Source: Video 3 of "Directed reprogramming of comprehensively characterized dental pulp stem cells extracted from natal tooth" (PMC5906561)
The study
The authors isolate dental pulp stem cells from the natal tooth of an 11-day-old girl, reprogram them to human induced pluripotent stem cells (hiPSC) with Sendai virus carrying POU5F1, SOX2, c-MYC and KLF4, and compare them with hiPSC made from adult skin fibroblasts and WI-38 embryonic lung fibroblasts.

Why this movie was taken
HiPSC clones from each of the three sources were put through directed differentiation towards one cell type per germ layer. The text cites the videos for the mesodermal arm, in which adherent hiPSC were treated with CHIR99021 (6 to 12 µM tested) following a published cardiomyocyte protocol. The caption does not say which of the three sources this file shows. It is a single-panel, transmitted-light view of live cells and cell clusters; no fluorescent marker is described. Day of differentiation, frame interval and scale are not given.

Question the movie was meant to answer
After the cardiac protocol, how do the cells and clusters look and behave, and does this fit the intended cell type?

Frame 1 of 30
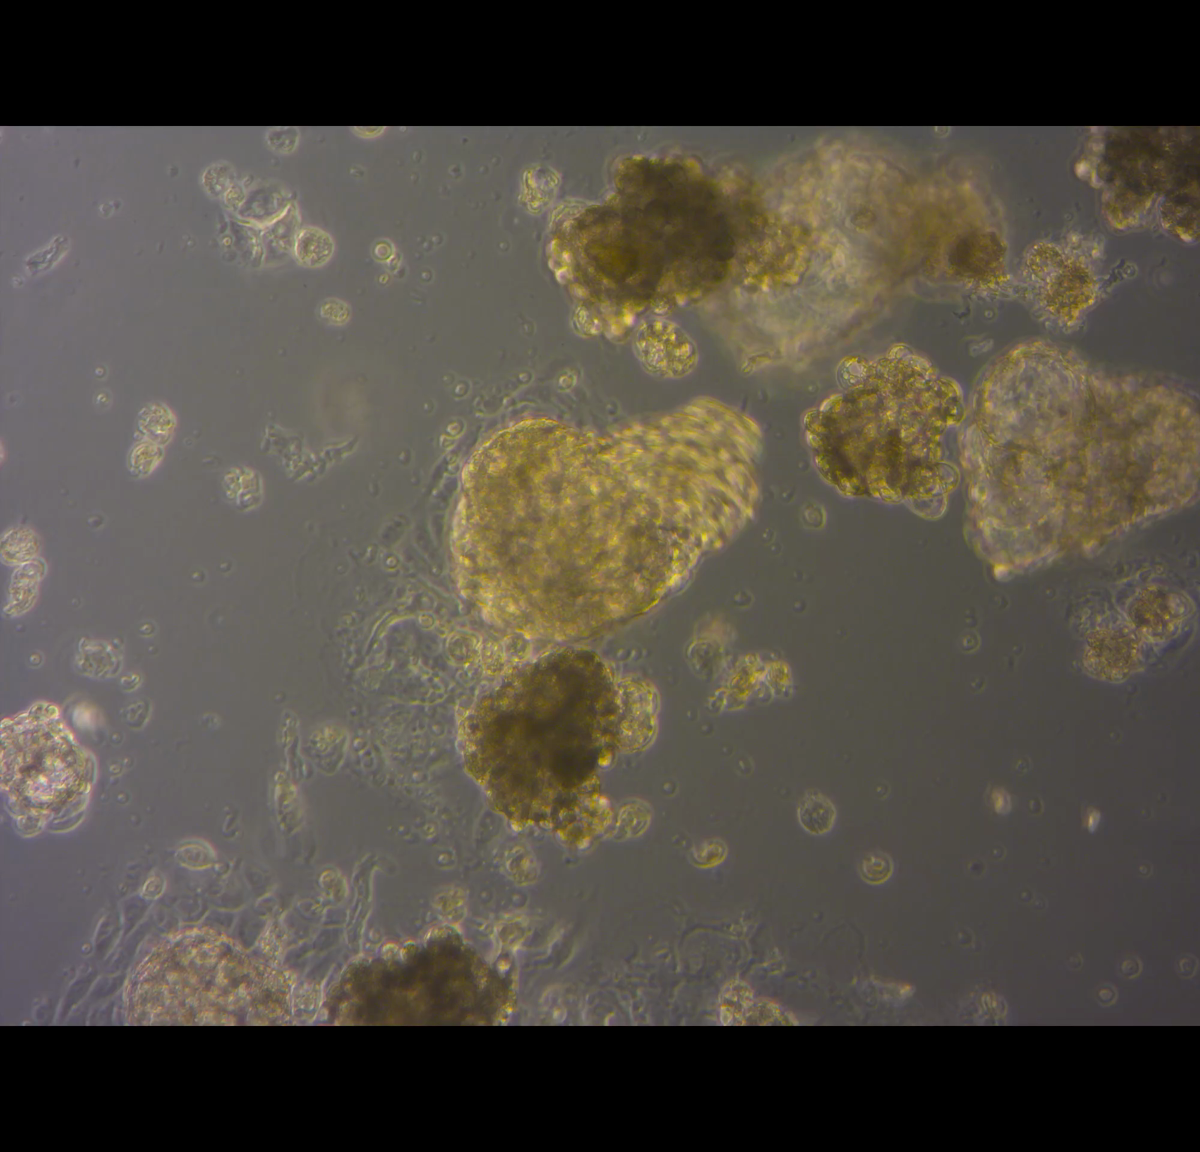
These are hiPSC descendants after the cardiac protocol. CHIR99021 inhibits GSK3, which stabilises β-catenin and, in other hPSC work, pushes cells through a primitive-streak-like state into mesoderm; when Wnt signalling later falls, some become cardiac progenitors and then cardiomyocytes. Such cells can beat without nerves: spontaneous depolarisation opens calcium channels, calcium releases more calcium from the sarcoplasmic reticulum, sarcomeres shorten, and gap junctions spread the excitation so a cluster contracts as a unit. The movie tests whether these clusters do that.

The culture is mixed now. The cells have gathered into compact, multicellular aggregates, the central one a smooth-edged, two-lobed body that lets light through and probably holds viable, tightly adhering cells. Flattened cells spread on the dish beside it, perhaps anchoring one side. Neighbouring aggregates are dense, ragged and studded with rounded cells, and many single round cells lie around them, which suggests considerable death or detachment, common in such protocols.

In the central aggregate, one lobe looks streaked while the other stays granular. The streaks could be aligned, elongated cells, or that lobe moving during the exposure, as a contraction would make it do. One frame cannot separate these, and shape alone does not identify cardiomyocytes.

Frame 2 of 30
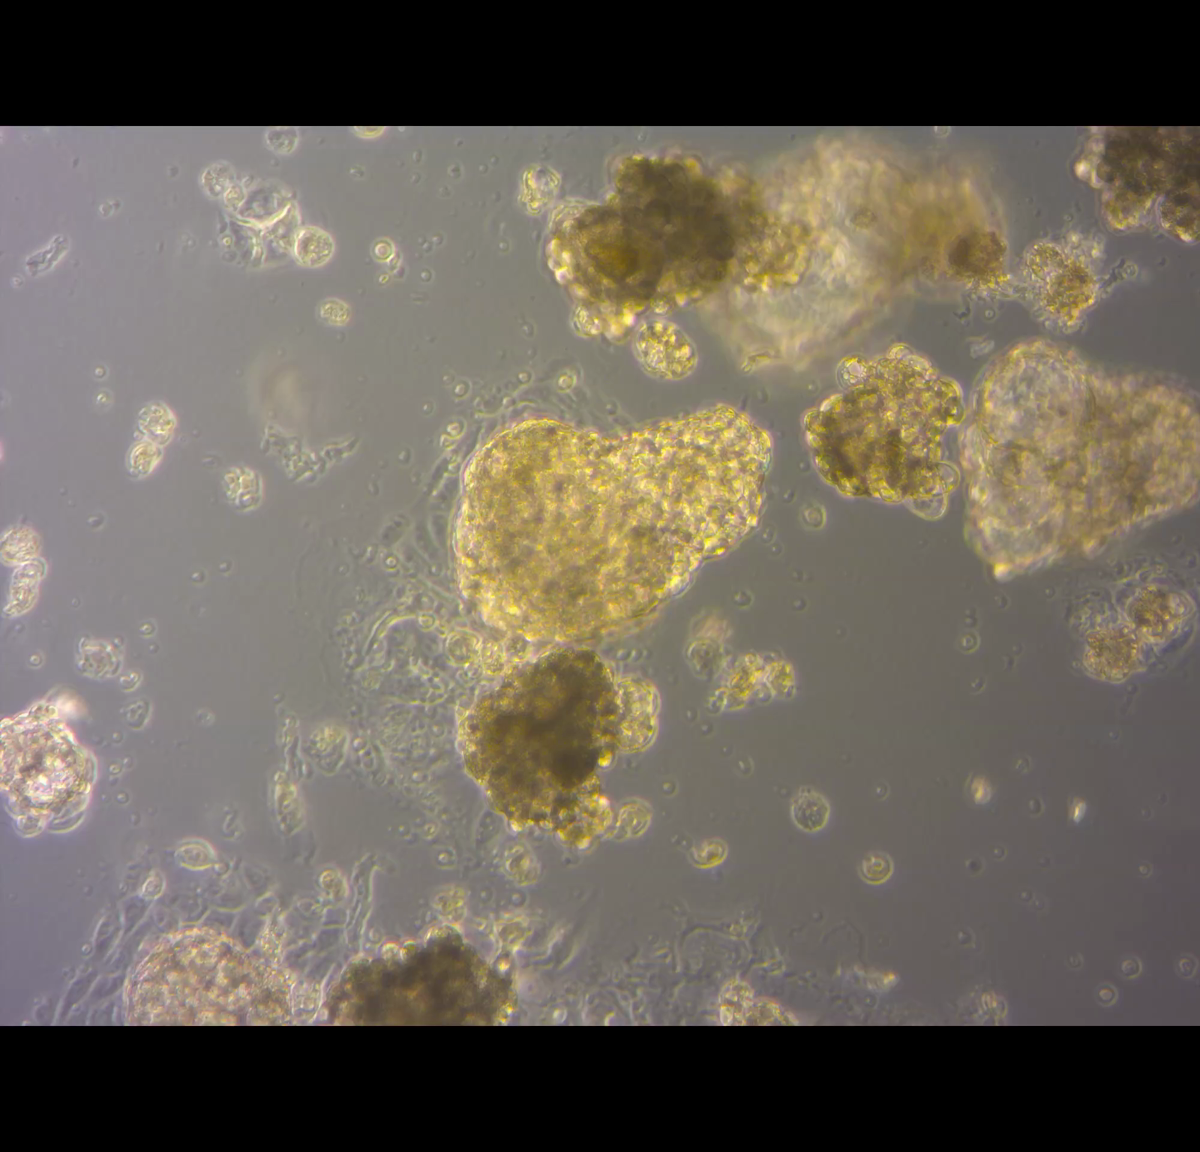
The narrower lobe of the central aggregate has just moved and is now at or near rest, so the streaks in the first frame were motion blur rather than aligned, elongated cells: the same lobe now resolves into granular, rounded cells. Its tip has shifted slightly outward and downward, while the broad lobe and the dense neighbouring aggregates barely move. The broad lobe is probably held by its contact with the dish, leaving the free lobe to swing.

Flow in the medium is a poor explanation, because loose floating cells drift the other way, and stage movement would have carried everything together. The force therefore probably arises inside the aggregate, as expected if coupled cardiomyocytes shorten together and then relax as calcium is pumped back into the sarcoplasmic reticulum. The outward shift would fit relaxation, but one displacement cannot fix the phase. Only repeated return to the same positions would establish beating.

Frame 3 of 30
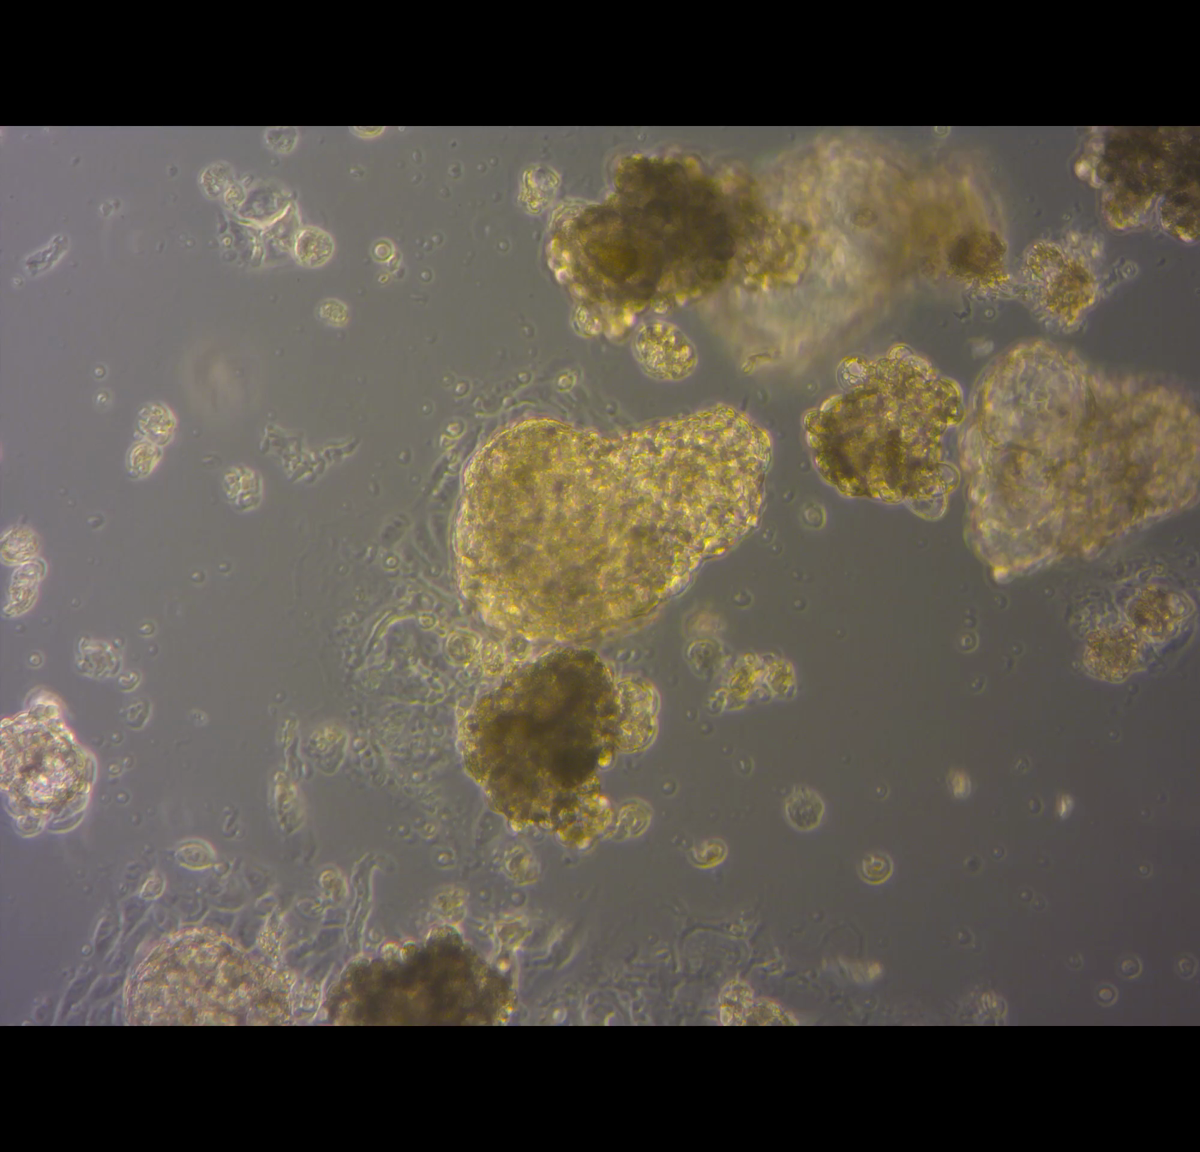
The central aggregate is quiet over this interval: its free lobe holds the same outline and position, and its rounded cells stay sharp, so the lobe is probably at rest between movements. If these are cardiomyocytes, this would be the diastolic pause, with cytosolic calcium low and sarcomeres relaxed while pacemaker-like cells slowly depolarise toward the next threshold. That is inference, since nothing here reports calcium or voltage. Because the frame interval is unknown, a complete beat could also have fallen between the two frames.

The pause strengthens the case against flow. Loose, out-of-focus cells keep drifting past, away from the free-lobe side, yet the lobe does not follow them, so a steady current does not account for its earlier displacement. Meanwhile the large pale aggregate beyond the small dense cluster shifts very slightly as a body while everything attached around it holds still. It may therefore have a movement of its own, not timed to the central one, though one small shift cannot show contraction. The dense, ragged aggregates and the attached spread cells show no clear movement. A return of the lobe's movement is still needed to show rhythm.

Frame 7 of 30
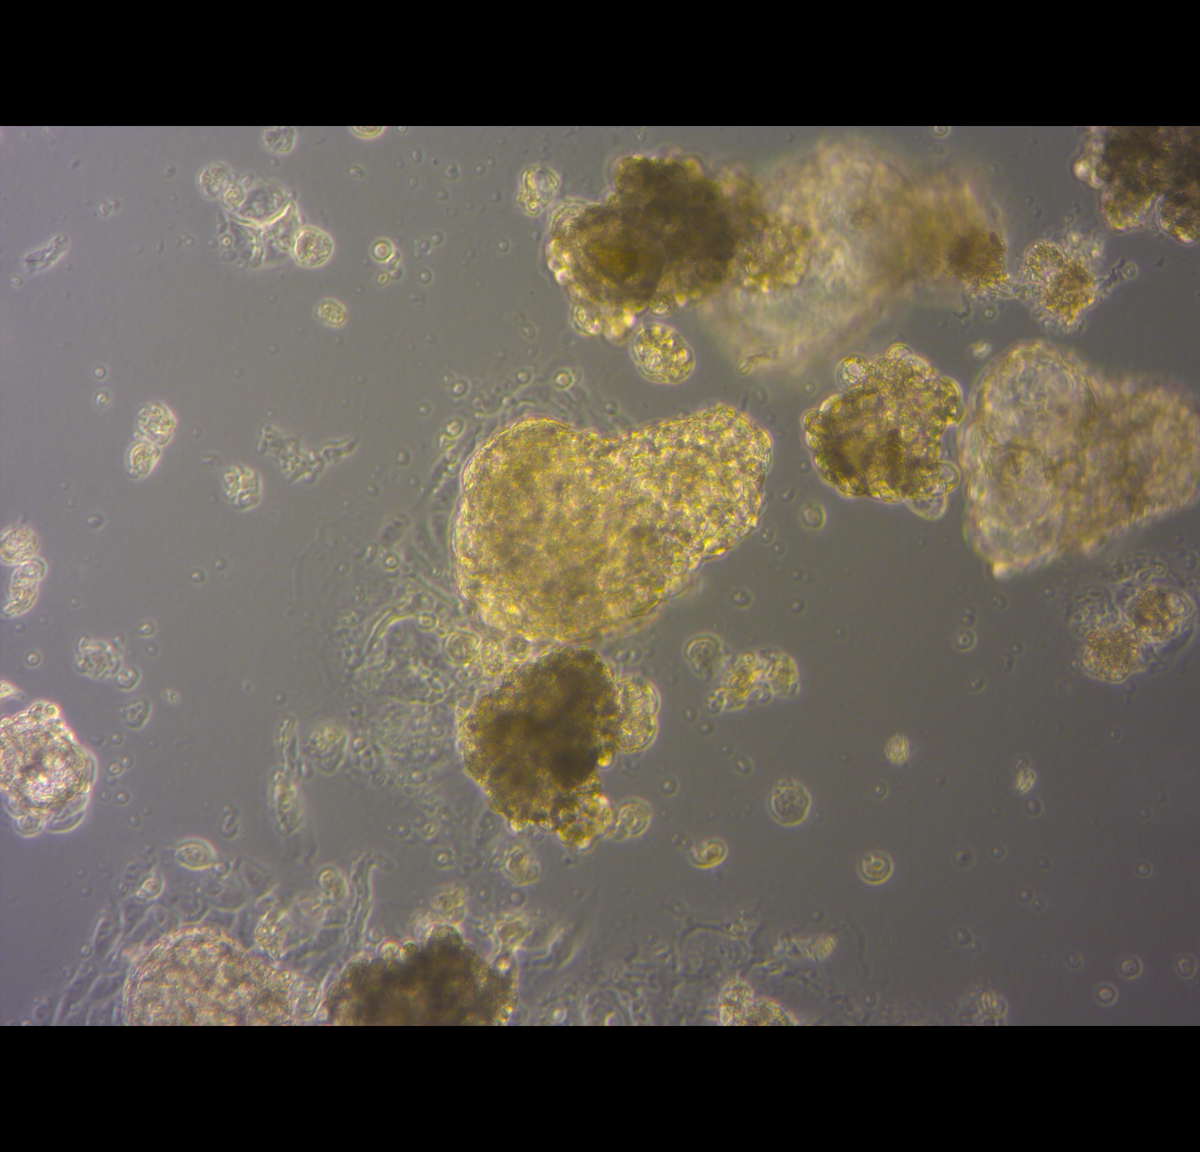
The central aggregate has contracted and relaxed once more over this interval and is now at rest. In frame 4 its free lobe was pulled back toward the broad lobe and upward, streaked by motion; by frame 5 it had returned, and it then held still, sharp and in its old place, through frame 7. The excursion repeats the displaced posture of frame 1 and ends at the same resting position, as expected if coupled contractile cells shorten together and then relax while calcium is pumped away. The movement is small, a few percent of the aggregate's length. Recurrence now favours beating, although regular rhythm and cell type are unproven.

The blurred pale aggregate behind the upper dense mass and the one beyond the small dense cluster also shift slightly, including at moments when the central lobe is still, so their movement may be their own.

Loose cells near the free lobe drift steadily toward the broad-lobe side, more slowly with time, while a nearby rounded cell stays put, presumably attached. Two drifting cells have become sharper, probably by settling. This one-way drift does not reverse when the lobe swings back, so flow is a poor explanation for the lobe's movement. These single cells have probably lost adhesion, some perhaps through death; their drift says nothing about contractility.

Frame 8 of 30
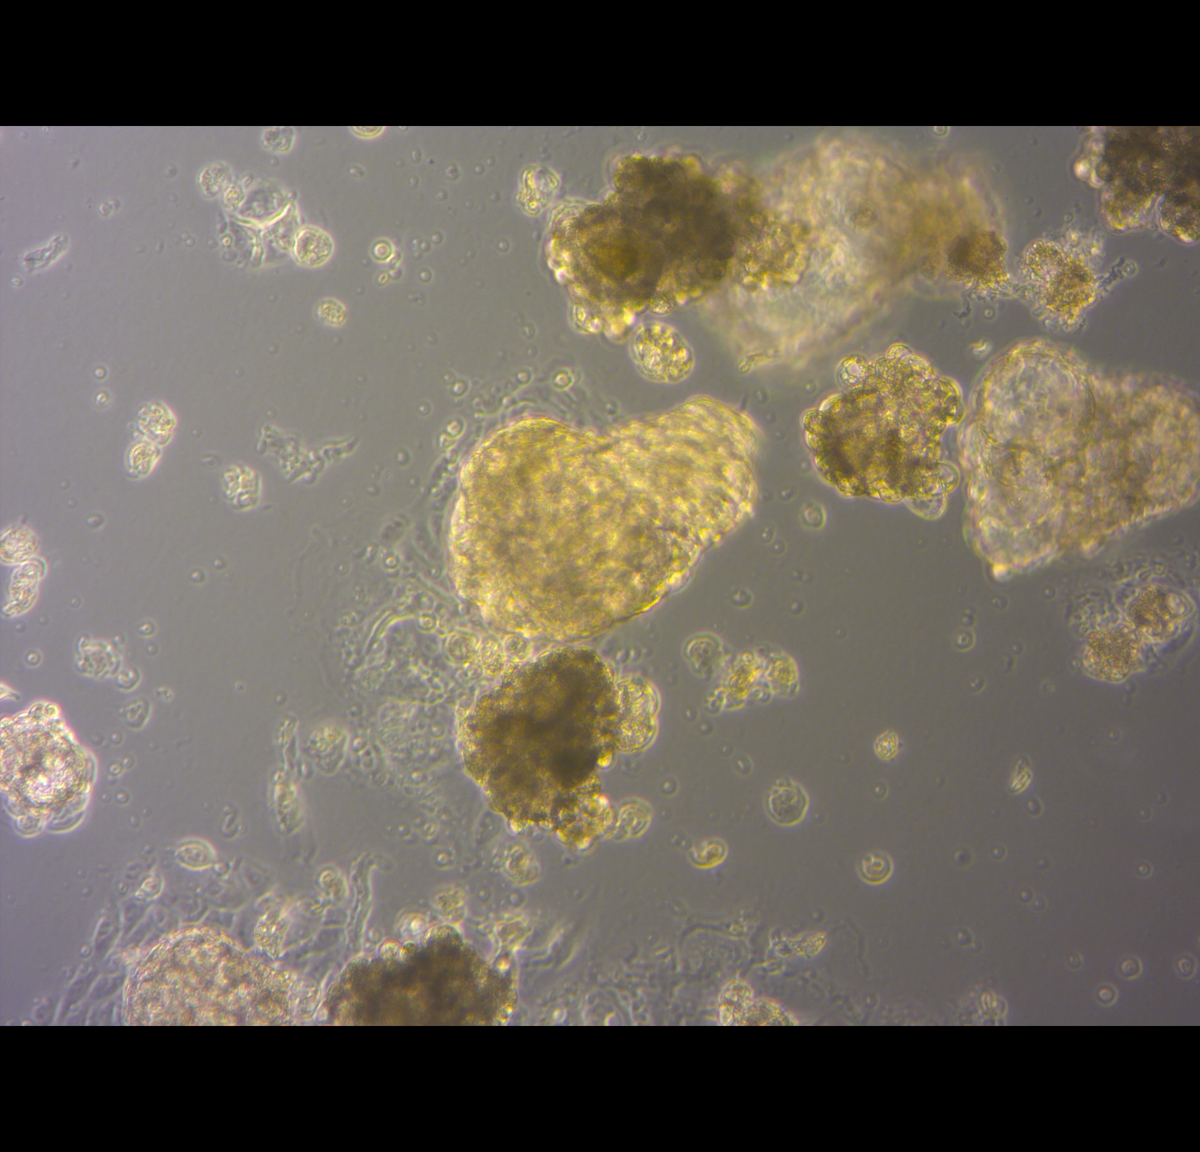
The central aggregate contracts again after three quiet frames, repeating the movement of frame 4. Its free lobe pulls back toward the broad lobe and upward, and the lobe's cells are streaked along the direction of travel because it is still moving during exposure. The displacement is graded: the tip travels farthest, the upper broad lobe shifts a little, and its lowest part, beside the dense cluster, hardly moves, while the lower edge sharpens. The body therefore deforms and tilts about a held lower side, probably where it is anchored.

Nearby loose cells drift on in their usual direction and stay sharp while the lobe blurs. The lobe moves faster within the exposure, and it had rested unmoved in the same drift during the quiet frames, so the current does not account for it. Probably a calcium rise has spread through coupled, sarcomere-bearing cells, which shorten together.

The pale aggregate behind the upper dense mass also shifts upward and tugs the dense mass slightly with it, whereas the pale aggregate beyond the small dense cluster hardly moves. The dense aggregates away from it stay still. Recurrence makes beating the best explanation, but regular rhythm and cardiomyocyte identity remain unproven.

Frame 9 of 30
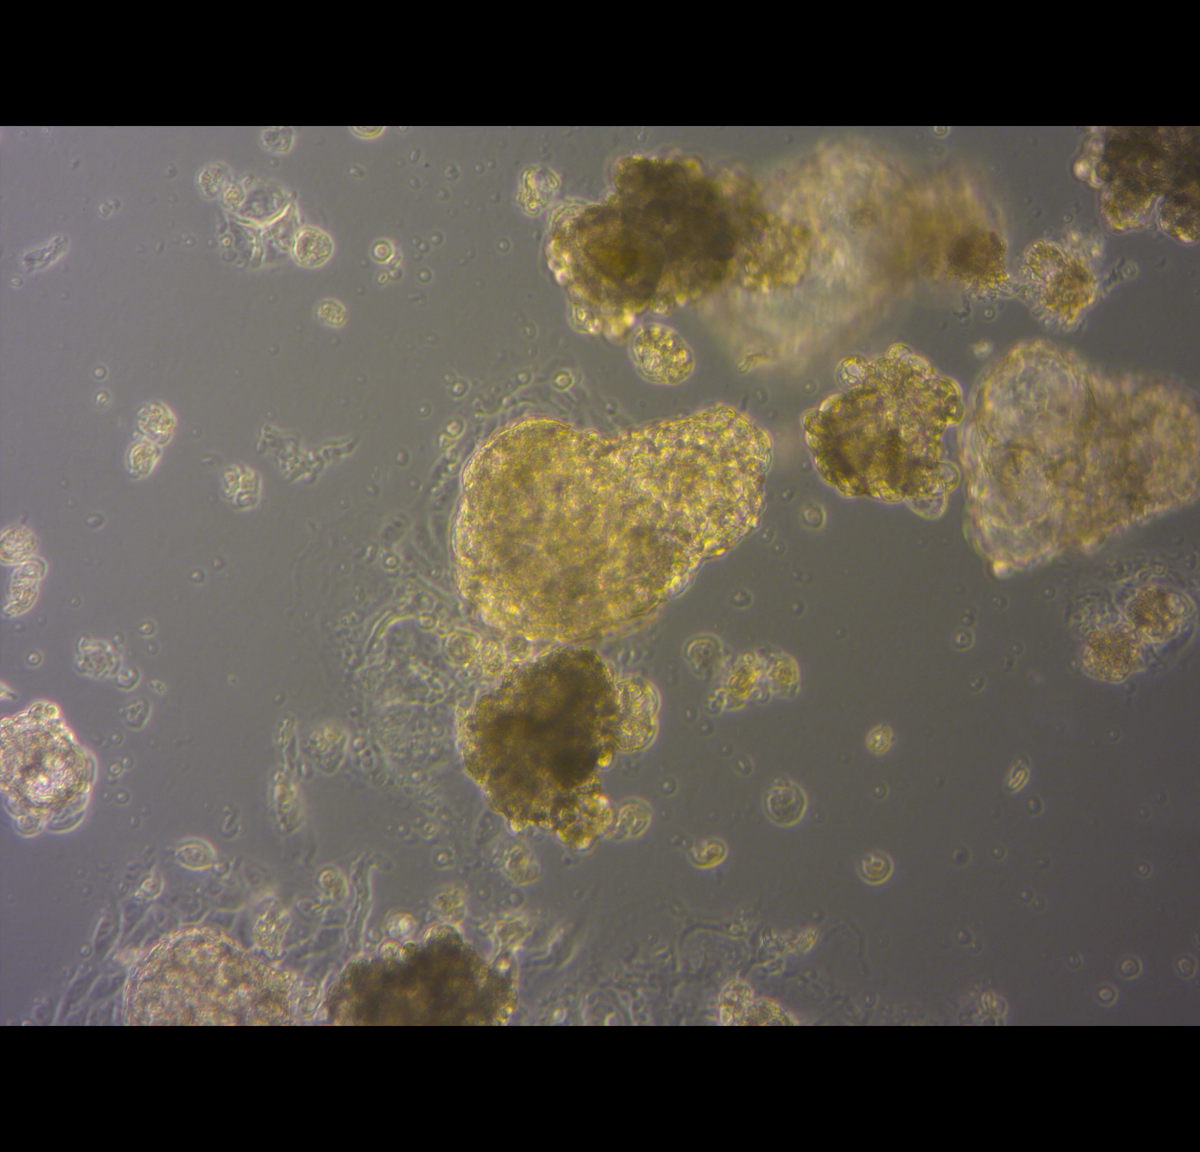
The central aggregate has relaxed, completing a contraction and recovery: its free lobe swings back outward and downward, and its streaked texture resolves again into sharp, rounded cells. The broad lobe also eases back slightly, and the lower edge loses its crispness, so the whole body regains its resting shape. The same recovery followed the displaced postures of frames 1 and 4, which supports reading the outward swing as relaxation.

Loose cells below the free lobe creep the opposite way, which again argues against flow. If these are cardiomyocytes, SERCA pumps and sodium-calcium exchange are probably lowering cytosolic calcium, releasing the cross-bridges while stretched tissue recoils. Three similar episodes make beating the best explanation, though regularity and cell identity remain unproven.

Two pale neighbours move as well, in opposite directions. The blurred one behind the upper dense mass, now vertically streaked, shifts back downward, and the one beyond the small dense cluster shifts upward to its most displaced position so far just as the central lobe rests. At least the second therefore appears to keep its own timing, probably with its own pacemaker cells. The upper dense mass is carried slightly with the pale body it touches, while the separate dense clusters below stay still, so contractility appears limited to some of the clusters.

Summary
HiPSC descendants have formed a mixed culture of compact translucent aggregates, dense ragged clusters, spread cells and loose rounded cells. The central aggregate behaves like contractile tissue. Its free lobe is drawn toward the broad lobe and usually blurred by movement in frames 1, 4, 8, 12, 14, 21, 23–24 and 26, with weaker excursions in frames 10 and 17. That makes ten separate episodes. In the other 19 frames it sits at nearly the same resting position. The largest excursions move its tip by about 4% of the aggregate's length. Loose cells meanwhile drift one way, ever more slowly, and never reverse with the lobe, so flow does not explain the movement.

In cardiomyocytes, spontaneous depolarisation admits calcium, which triggers further release from the sarcoplasmic reticulum. Sarcomeres shorten, gap junctions coordinate the cells, and calcium removal permits relaxation. This mechanism probably drives the aggregate, but the movie reports neither calcium nor voltage. Times can be given only as frame numbers because the interval is unknown.

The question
The movie answers partly. After the cardiac protocol, at least one compact aggregate moves repeatedly and reversibly, as expected of spontaneously beating cardiomyocytes, and two pale neighbours move back and forth less strongly. Frames 3, 4 and 5 and frames 7, 8 and 9 are the best evidence, each showing rest, contraction and recovery. The central body deforms while attached cells and the dense clusters below it stay still, which argues against stage movement.

Beating fits the intended cell type but does not prove it, since other muscle cells can contract. The gaps between contracted frames vary from two to seven frames, but the sampling is too sparse to tell an irregular rhythm from beats falling between frames. The movie therefore cannot give beat rate or regularity, nor cardiomyocyte yield or hiPSC source. Separate dense clusters and spread cells show no clear contraction, so the response appears uneven.

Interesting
1. The pale aggregates appear to move on their own schedules. The one beyond the small dense cluster shifts while the central lobe is still (frames 2 to 3), hardly moves when the lobe contracts (frame 8) and is strongly displaced when it rests (frame 9); the one behind the upper dense mass moves between frames 5 and 6, with the central lobe at rest. Separate, uncoupled pacemakers are the likeliest reason. Confidence is moderate: the shifts recur but are small and out of focus. Calcium imaging at a known frame rate would test synchrony.

2. The dense clusters below stay still while the translucent body contracts, and the upper dense mass moves only slightly, apparently carried by the pale aggregate it touches. They may be dying, non-cardiac, or too stiff to deform. The difference is fairly clear here; its cause is uncertain. In other hPSC work CHIR99021 killed cells in a dose- and density-dependent way [PMC5989659]. Viability dyes, calcium imaging and cardiac troponin T staining of sections would separate these options.

3. The free lobe travels several times farther than the broad lobe, whose lowest part hardly moves, and it keeps returning to nearly the same position. Attachment may restrain the broad lobe and help elastic recoil, or contractile cells may be concentrated unevenly. The asymmetry is clear, its cause a guess. Gently detaching the aggregate, then mapping calcium and sarcomeres, would test both.

